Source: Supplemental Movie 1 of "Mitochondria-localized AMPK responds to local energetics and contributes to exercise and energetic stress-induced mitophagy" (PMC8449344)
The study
The authors ask whether a pool of the energy sensor AMPK is located at mitochondria in mouse and human tissues, and how it behaves under energetic stress such as exercise, ischemia or drugs. One approach is imaging a mitochondria-targeted AMPK biosensor in single muscle fibres before and after 20 min of electrical stimulation.

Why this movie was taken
It documents the stimulation set-up for cultured fibres. Single fibres were isolated with collagenase from the flexor digitorum brevis (FDB) muscle of adult mice (C57BL/6 in the related experiment) and placed on Matrigel-coated glass between two parallel platinum electrodes about 10 mm apart, in Tyrode's buffer. The movie legend gives 100 Hz, 300 ms trains every second, 0.3 ms pulses, 15 V; the Methods give 70 Hz, 350 ms every 2 s, 150 V for cultured fibres, so the exact settings are unsure. The view looks like transmitted light with no fluorescent marker, apparently filmed off a computer screen; parts of other software windows are at the right. The software shows 28.00 FPS, but true elapsed time is not given. No scale bar.

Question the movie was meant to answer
How do the cultured fibres behave, in shape and position, during electrical stimulation?

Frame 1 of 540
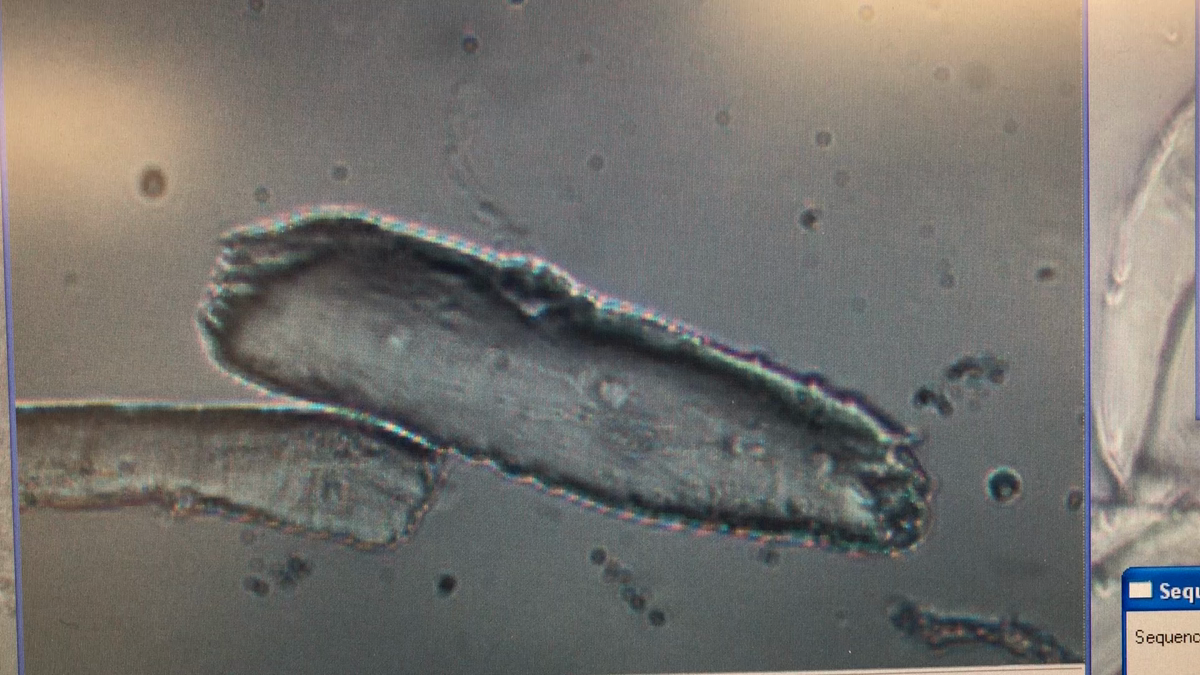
Two muscle fibres freed by collagenase from the foot's flexor digitorum brevis lie against each other, the smaller running out of view. Each is a single multinucleate cell packed with myofibrils, with mitochondria between them supplying ATP. In skeletal muscle generally, a field pulse depolarises the sarcolemma, the action potential enters the T-tubules, and voltage sensors there open ryanodine receptors on the sarcoplasmic reticulum. Calcium then frees actin for myosin, and sarcomeres shorten until SERCA pumps the calcium back. At 70–100 Hz, pulses outpace relaxation and should fuse into a brief tetanus. Cross-bridges, SERCA and Na⁺/K⁺ pumps all spend ATP, the energetic stress that AMPK senses. This unlabelled movie reports only the mechanics: whether fibres shorten, recover and stay in place.

The main fibre looks largely intact, with a continuous, refractile border. One end is fluted, probably the folded myotendinous surface once anchored to tendon; the opposite end is darker and ragged, perhaps from dissociation damage. With no tendon load, only Matrigel adhesion and internal elasticity would resist shortening. The fibre is rather stout for this muscle, roughly four times longer than wide, so it could be partly shortened already; one frame cannot tell rest from contraction.

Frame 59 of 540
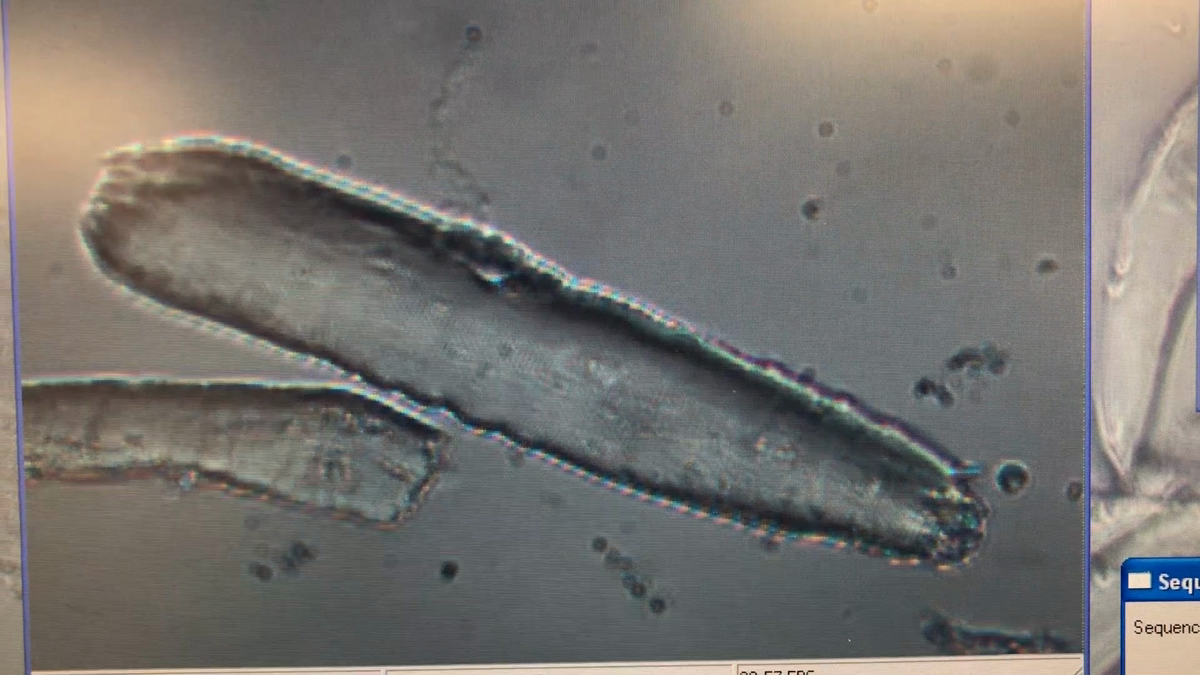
The main fibre finishes a contraction and then relaxes: the stout shape I hesitated over at the start was a shortening still under way. It loses about another 6% of its length by about frame 8, and its ends begin to move outward at frame 10. Nearly nine-tenths of the lost length is back by frame 20, and slow creep then carries it to a rest about a third longer than its shortest state and somewhat slimmer, as a near-constant-volume cell should be. Probably SERCA has returned calcium to the sarcoplasmic reticulum, thin filaments have switched off and cross-bridges have detached; titin and the connective sheath can then restore sarcomere length without a tendon pulling. No twitch interrupts the rest.

Both ends move outward, the fluted end more than twice as far and with its folds partly smoothed, so the strongest hold is probably nearer the ragged end, through Matrigel or contact with the neighbour. That neighbour shifts sideways a little as the main fibre slims, without changing length, perhaps because it is damaged or inexcitable. The ragged end evidently did not stop the main fibre from contracting and recovering.

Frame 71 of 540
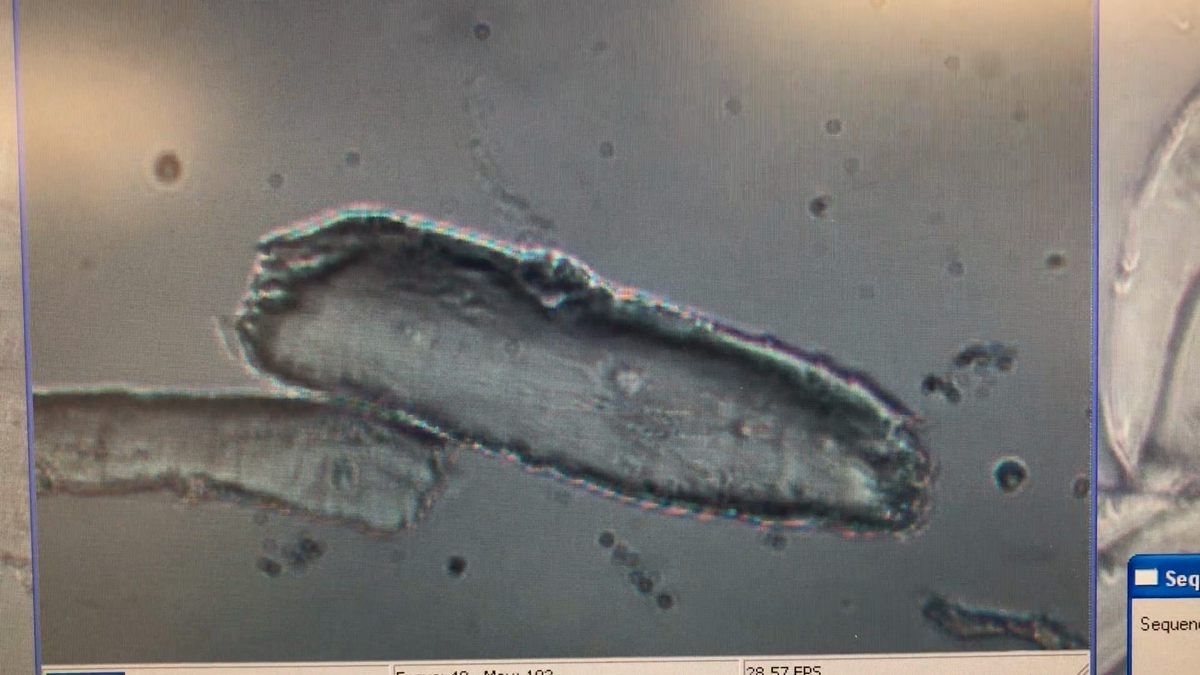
The main fibre contracts again, so its excitation and contractile machinery still work after the earlier relaxation. About three-quarters of the shortening occurs between frames 59 and 61. The fibre does not then hold still: it keeps tightening at a slow, steady rate until frames 69–70, ending about a quarter below its relaxed length and stouter. A fast rise with sustained shortening and no visible relaxation between pulses fits a fused tetanus: probably each pulse releases more calcium before SERCA can clear the last. The slow phase may be cross-bridges still cycling, and spending ATP, as they compress the fibre's elastic parts and drag against Matrigel. Without a stimulus marker or elapsed time, I cannot assign this to a particular train.

The fluted end again travels more than twice as far as the ragged end, uncovering a particle, and its folds deepen as the surface buckles. That supports stronger anchorage nearer the ragged end. The fibre also tilts slightly against its neighbour, which is pushed aside without shortening. By frame 71 the fluted end has a doubled edge whose outer outline lies beyond its position at frame 69, so relaxation has just begun.

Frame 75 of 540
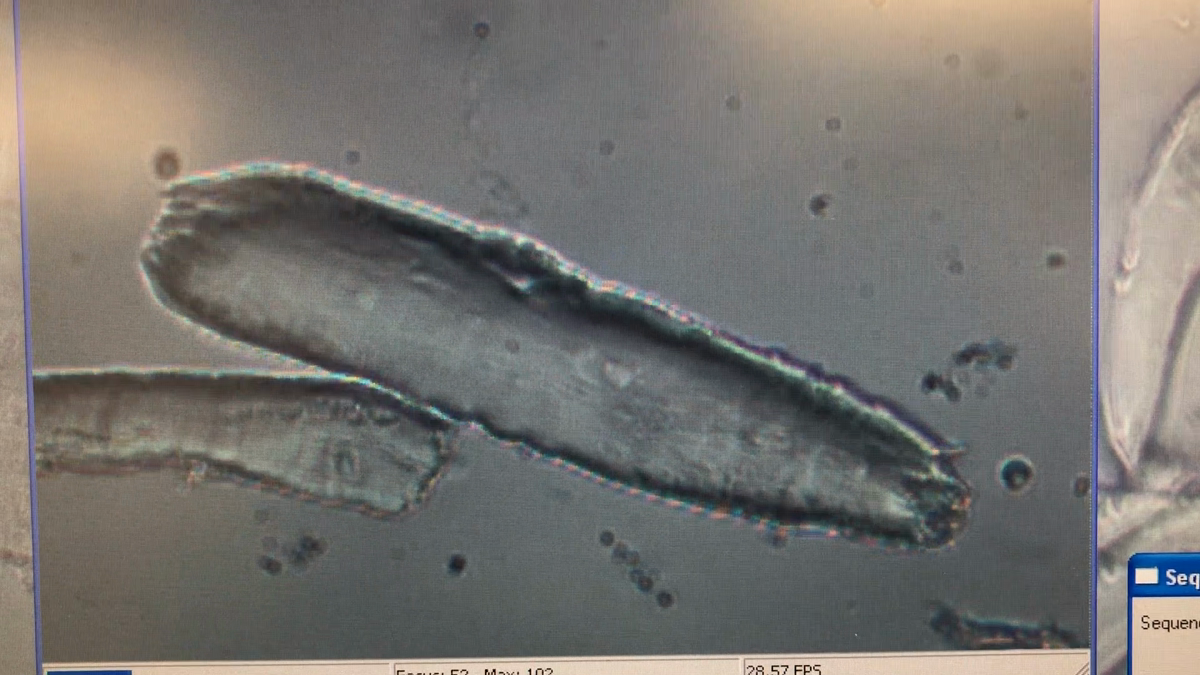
The main fibre carries its relaxation on. It regains about three-fifths of its lost length by frame 75, becoming about a sixth longer and slimmer while the terminal folds open out. Both ends recover nearly in step, each having covered roughly 60–65% of its own return, and the lengthening is already slowing by frame 75. The fluted end again covers more than twice the distance, so the off-centre hold persists.

Re-extension takes longer than the earlier shortening. That fits calcium release having stopped, probably at the end of a train, with the pace then set by SERCA uptake, cross-bridge detachment and passive recoil against fluid and Matrigel drag. SERCA still spends ATP here, so the energy cost outlasts the contraction.

The fluted end swings away from the neighbour, opening a wedge between them. The neighbour shifts slightly without changing length, so it is probably carried passively as the stout fibre slims, rather than contracting itself.

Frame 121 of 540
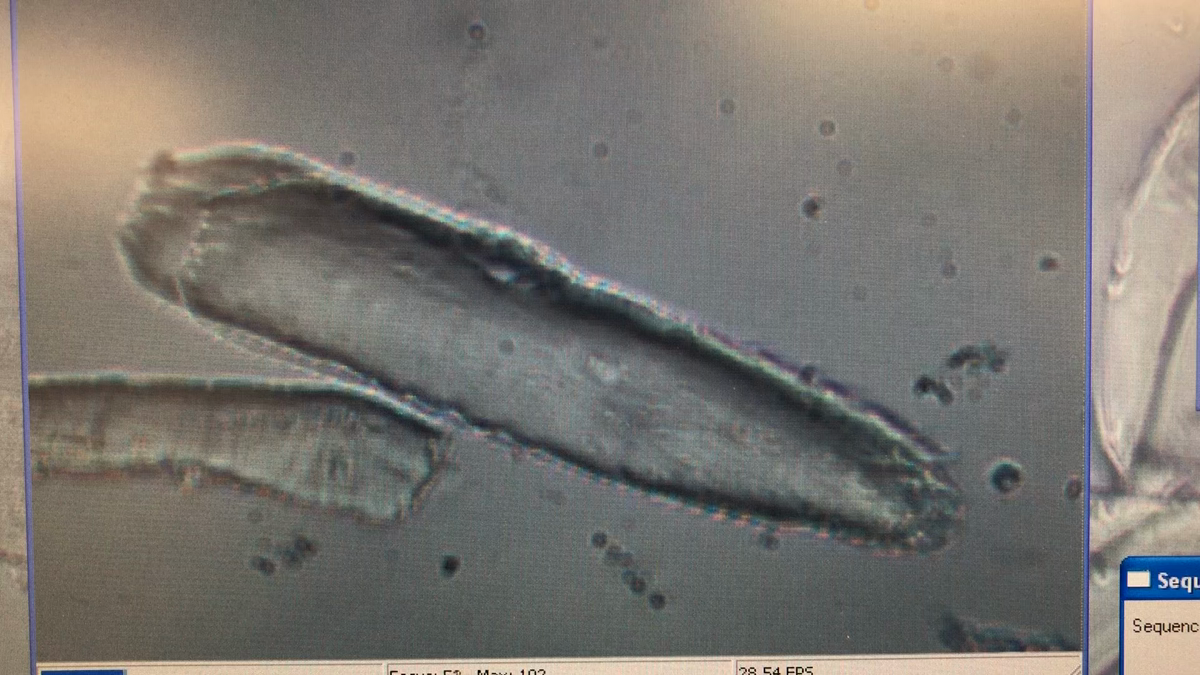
The main fibre finishes relaxing, rests, then starts a third contraction. Its fluted end creeps outward past the particle by frame 83, barely moves after frame 90, and holds through frame 113. With no visible twitching, the thin filaments are presumably switched off, while SERCA and Na⁺/K⁺ pumps restore their gradients and mitochondria and phosphocreatine replenish ATP.

By frame 121 the fluted end is drawing inward. Its relaxed and partly shortened outlines are superimposed because one exposure blends two moments, so the shortening is fast. The neighbour still does not visibly shorten.

Contractions now begin near frames 60 and 120, and the earlier shortened phase lasted about 11 frames. That regularity points to pacing by the electrodes rather than spontaneous activity. If playback is uniform, the fibre stays fully shortened for just under a fifth of each cycle, closer to the Methods' 350 ms every 2 s than to the legend's 300 ms every second. Most of each cycle is therefore recovery.

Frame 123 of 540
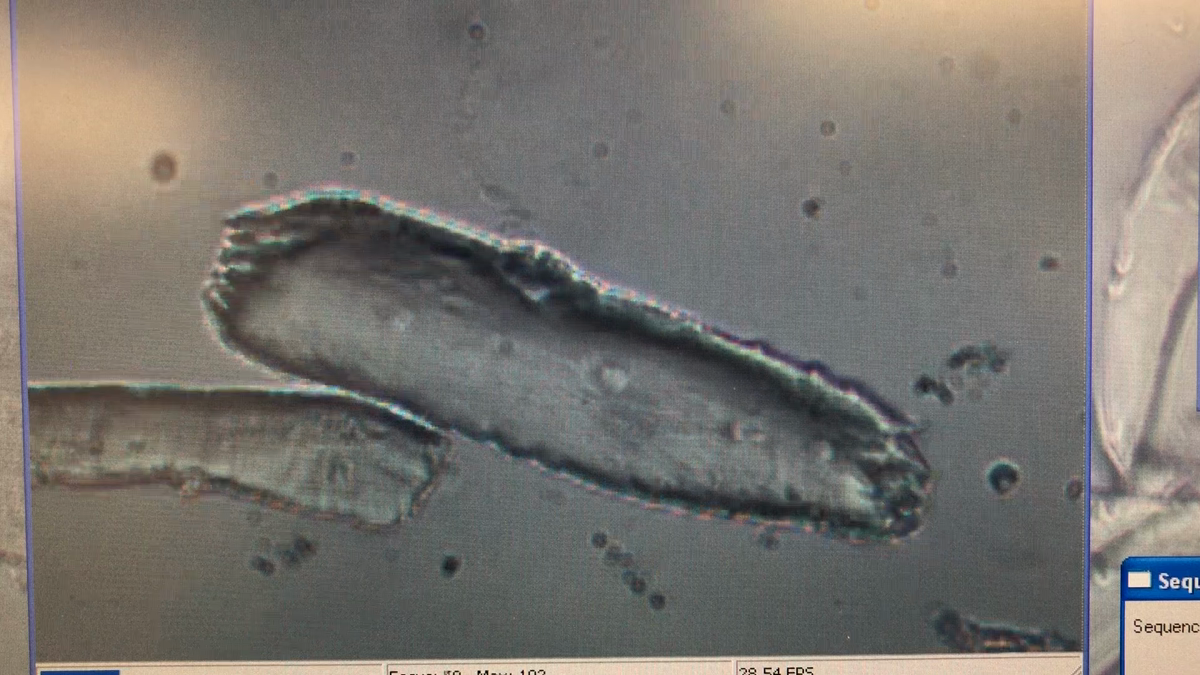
The main fibre carries its third contraction forward, becoming about a fifth shorter than at rest and visibly stouter by frame 123. That is less than the earlier full contraction, so myosin is probably still pulling the sarcomeres shorter. The ragged end makes about four-fifths of its move by frame 122, while the fluted end, only about three-fifths done, keeps travelling and uncovers the particle again.

A bright inclusion inside the fibre drifts slightly toward the ragged end, which itself moves inward. The still point therefore lies between them, about two-thirds of the way from the fluted end. The segments on either side of the inclusion both shorten, but not equally: by about 24% on the fluted side and 17% on the ragged side. Excitation and calcium release thus probably reach both segments, with the ragged part held back by adhesion, damage or stiffness. Because the still point lies beyond the neighbour's tip, Matrigel adhesion now seems likelier than contact as the hold.

The surface buckles as the sarcolemma and its basal lamina go slack over shortening myofibrils. The neighbour is nudged as the wedge closes, without shortening.

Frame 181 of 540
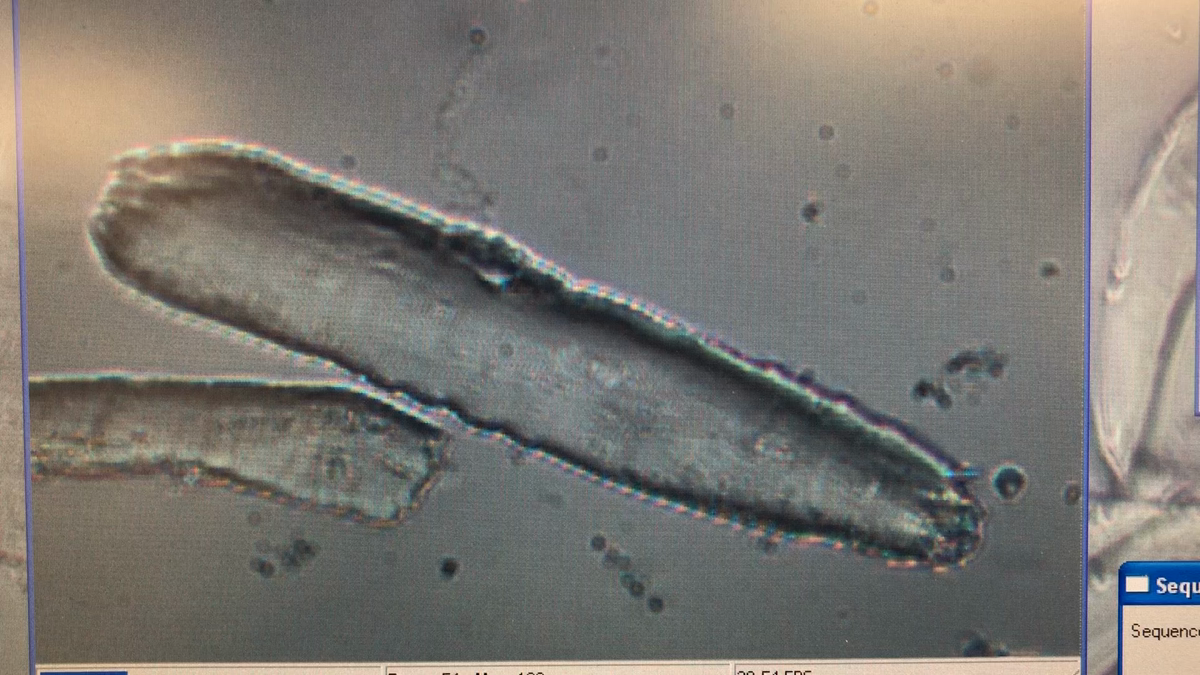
The main fibre completes its third contraction, then relaxes and rests. It tightens steadily by about another 5% of its rest length beyond frame 123, to its shortest near frame 131. By frame 133 its fluted end shows a doubled outline, as myosin lets go about 12 frames after this contraction began, repeating the earlier timing. Nearly nine-tenths of the re-extension is done by frame 142, with only slow creep after that. The fast phase probably follows falling calcium and cross-bridge detachment, the creep viscoelastic recoil against Matrigel and fluid.

The fluted end covers the particle again, with almost all of the length restored. That argues against contracture or rigor, so ATP still suffices for detachment and calcium uptake, though AMPK activity is not reported here. The neighbour still only shifts passively. A dark fragment beyond the ragged end moves outward farther than a closer particle. It stood farther out in this contraction than in the previous one, so it is not simply swinging to and fro with the fibre; it may be loosely attached and drifting, or pulled by something out of view. No new contraction is visible at frame 181, consistent with the roughly 60-frame pacing.

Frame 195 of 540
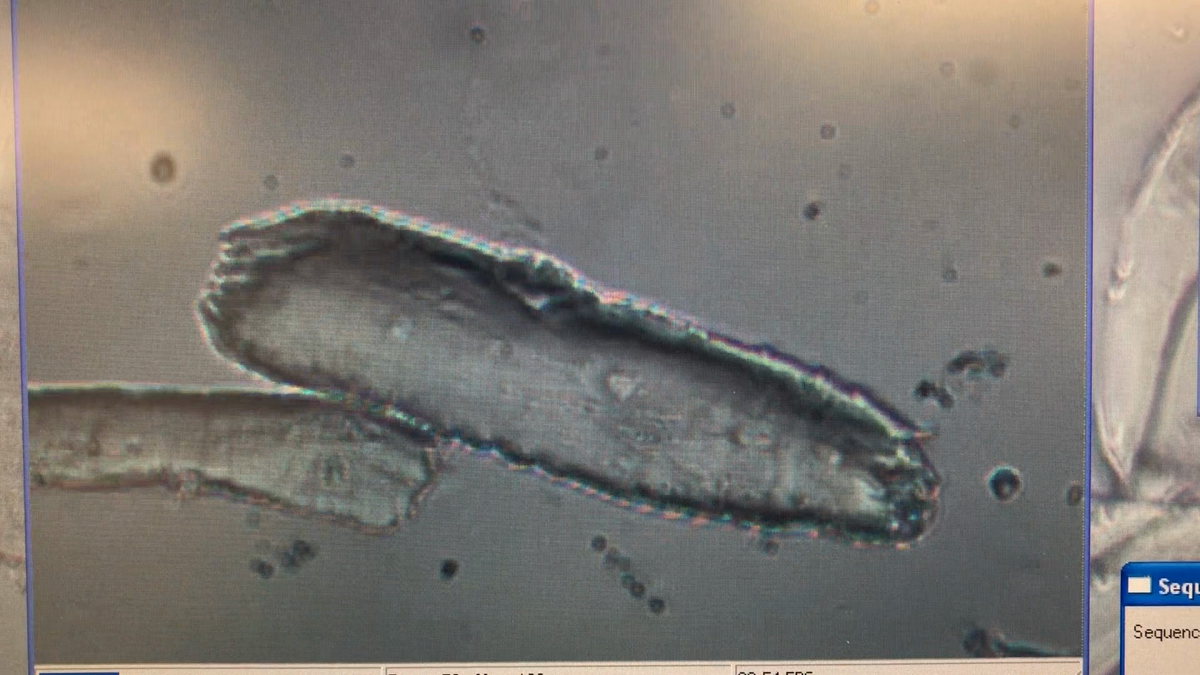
The main fibre goes through a fourth contraction and begins to relax, on schedule. By frame 183 about two-thirds of the shortening is done, with the ragged end nearer its final position than the fluted end. The fibre then tightens more slowly but without pause until about frame 192, when it is about a quarter shorter and stouter. Its end doubles at frame 193, and by frame 195 the fibre has regained roughly a quarter of the lost length.

Onset and release both fall about 61 frames after those of the third contraction, strengthening the case for electrode pacing. Comparable shortening shows no mechanical fatigue yet, so calcium release and ATP supply probably still meet demand, although lightly loaded shortening is a poor gauge of force.

The thickening fibre again swings against its neighbour, which is pushed aside as one piece without shortening. The dark fragment beyond the ragged end jumps inward by frame 183, and the closer particle shifts the same way by about 1% of the fibre's length, much less than the ragged end's own 7% or so. Drag through shared fluid or Matrigel could therefore move both; another out-of-view fibre contracting in step remains possible.

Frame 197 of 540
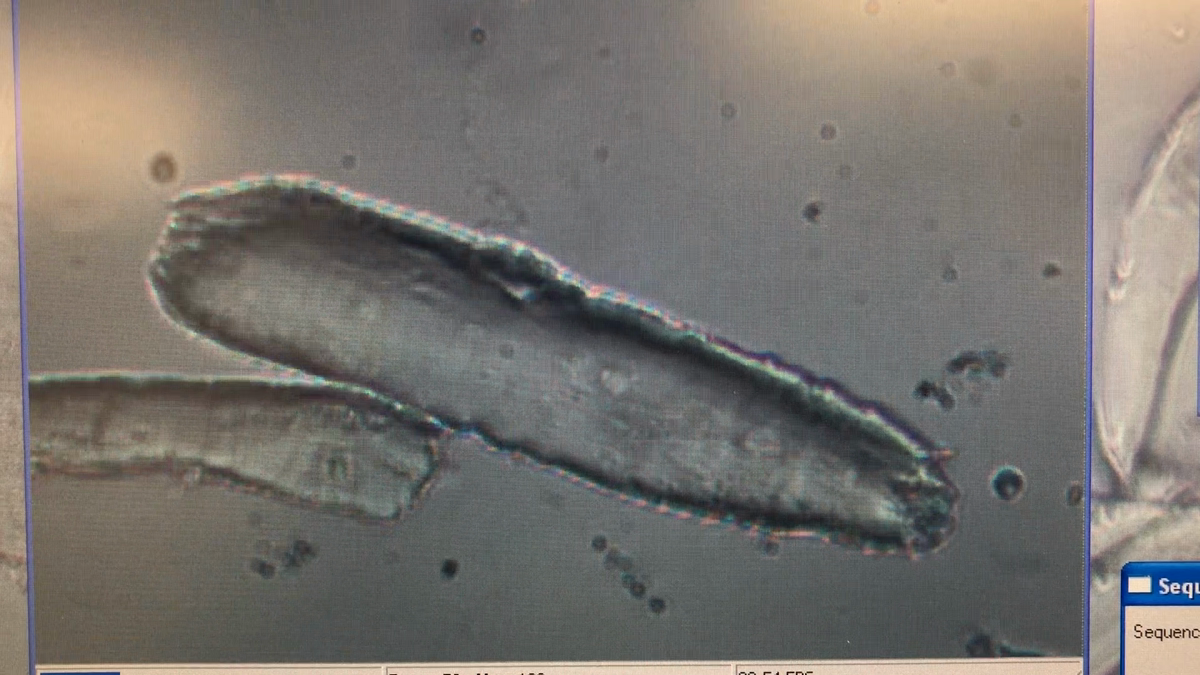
The main fibre is in the fast phase of relaxation, lengthening by about a tenth in two frames and slimming. It has regained over half of its lost length. Falling calcium should be switching off the thin filaments, leaving too few attached cross-bridges to resist recoil by titin and the compressed fibre. The terminal folds open as the sarcolemma and basal lamina tighten again.

The inclusion drifts slightly toward the fluted end, reversing its movement during contraction. The fluted-side segment lengthens by about 12% and the ragged-side segment by about 9%, but the fluted side had also shortened more, so in two frames each regains about a third of its own loss. This indicates that sarcomeres relax on a similar time course along the fibre, including near the ragged end, so local damage has not obviously slowed calcium removal there. The fluted end's more than twofold greater travel again fits off-centre Matrigel anchorage.

The neighbour follows the slimming fibre sideways, its visible body moving at least as much as its tip while its length stays the same. It is probably carried or let go as a rigid piece; what happens to it out of view is unknown.

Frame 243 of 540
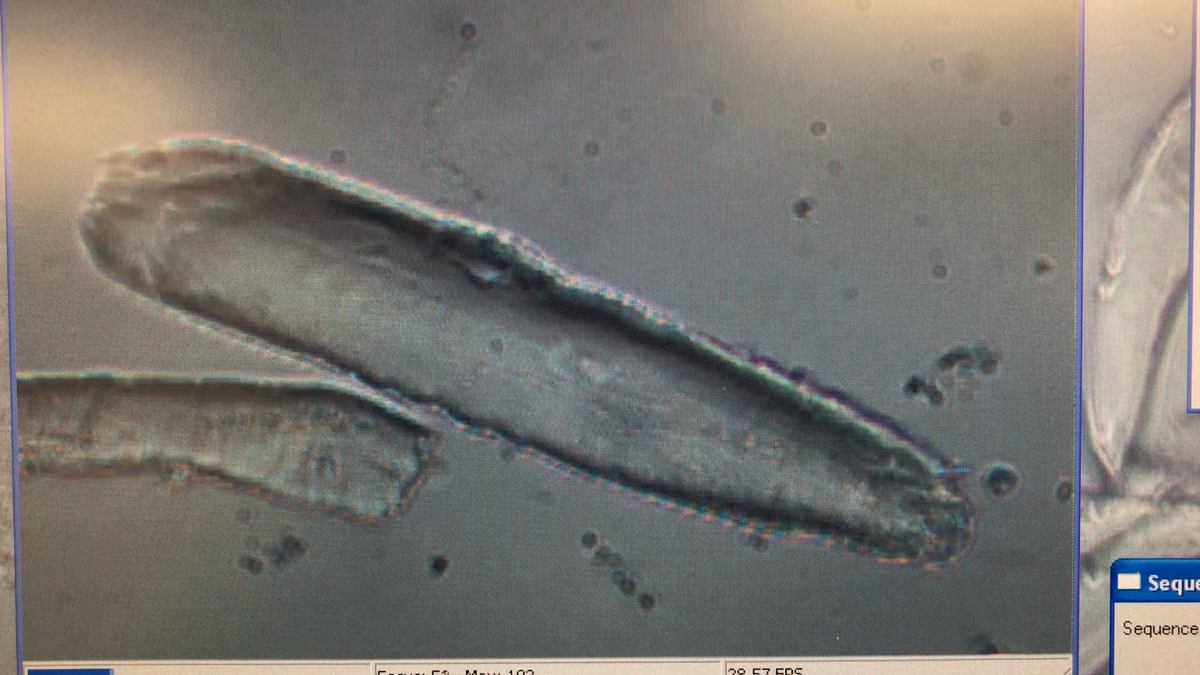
The main fibre finishes relaxing, rests, and starts a fifth contraction. By frame 205 it has regained almost nine-tenths of its lost length. Its fluted end then creeps outward ever more slowly, covering the particle again, and has all but stopped by frame 235. This nearly full return suggests that calcium clearance and cross-bridge detachment largely keep up with the pacing; the rest length is less than 1% below that before the second contraction, too little to interpret on its own. Resting sarcomeres do not mean idle pumps: mitochondria and phosphocreatine are probably still repaying the ATP cost.

In frame 243 a second outline appears well inside the fluted end, the blend of relaxed and shortening positions seen at the third onset. Their separation is about 6–7% of fibre length, so activation still produces rapid shortening; its final extent cannot yet be judged.

This onset comes about 61 frames after the fourth, extending the regular pacing. The neighbour is separated by the wedge again and does not shorten.

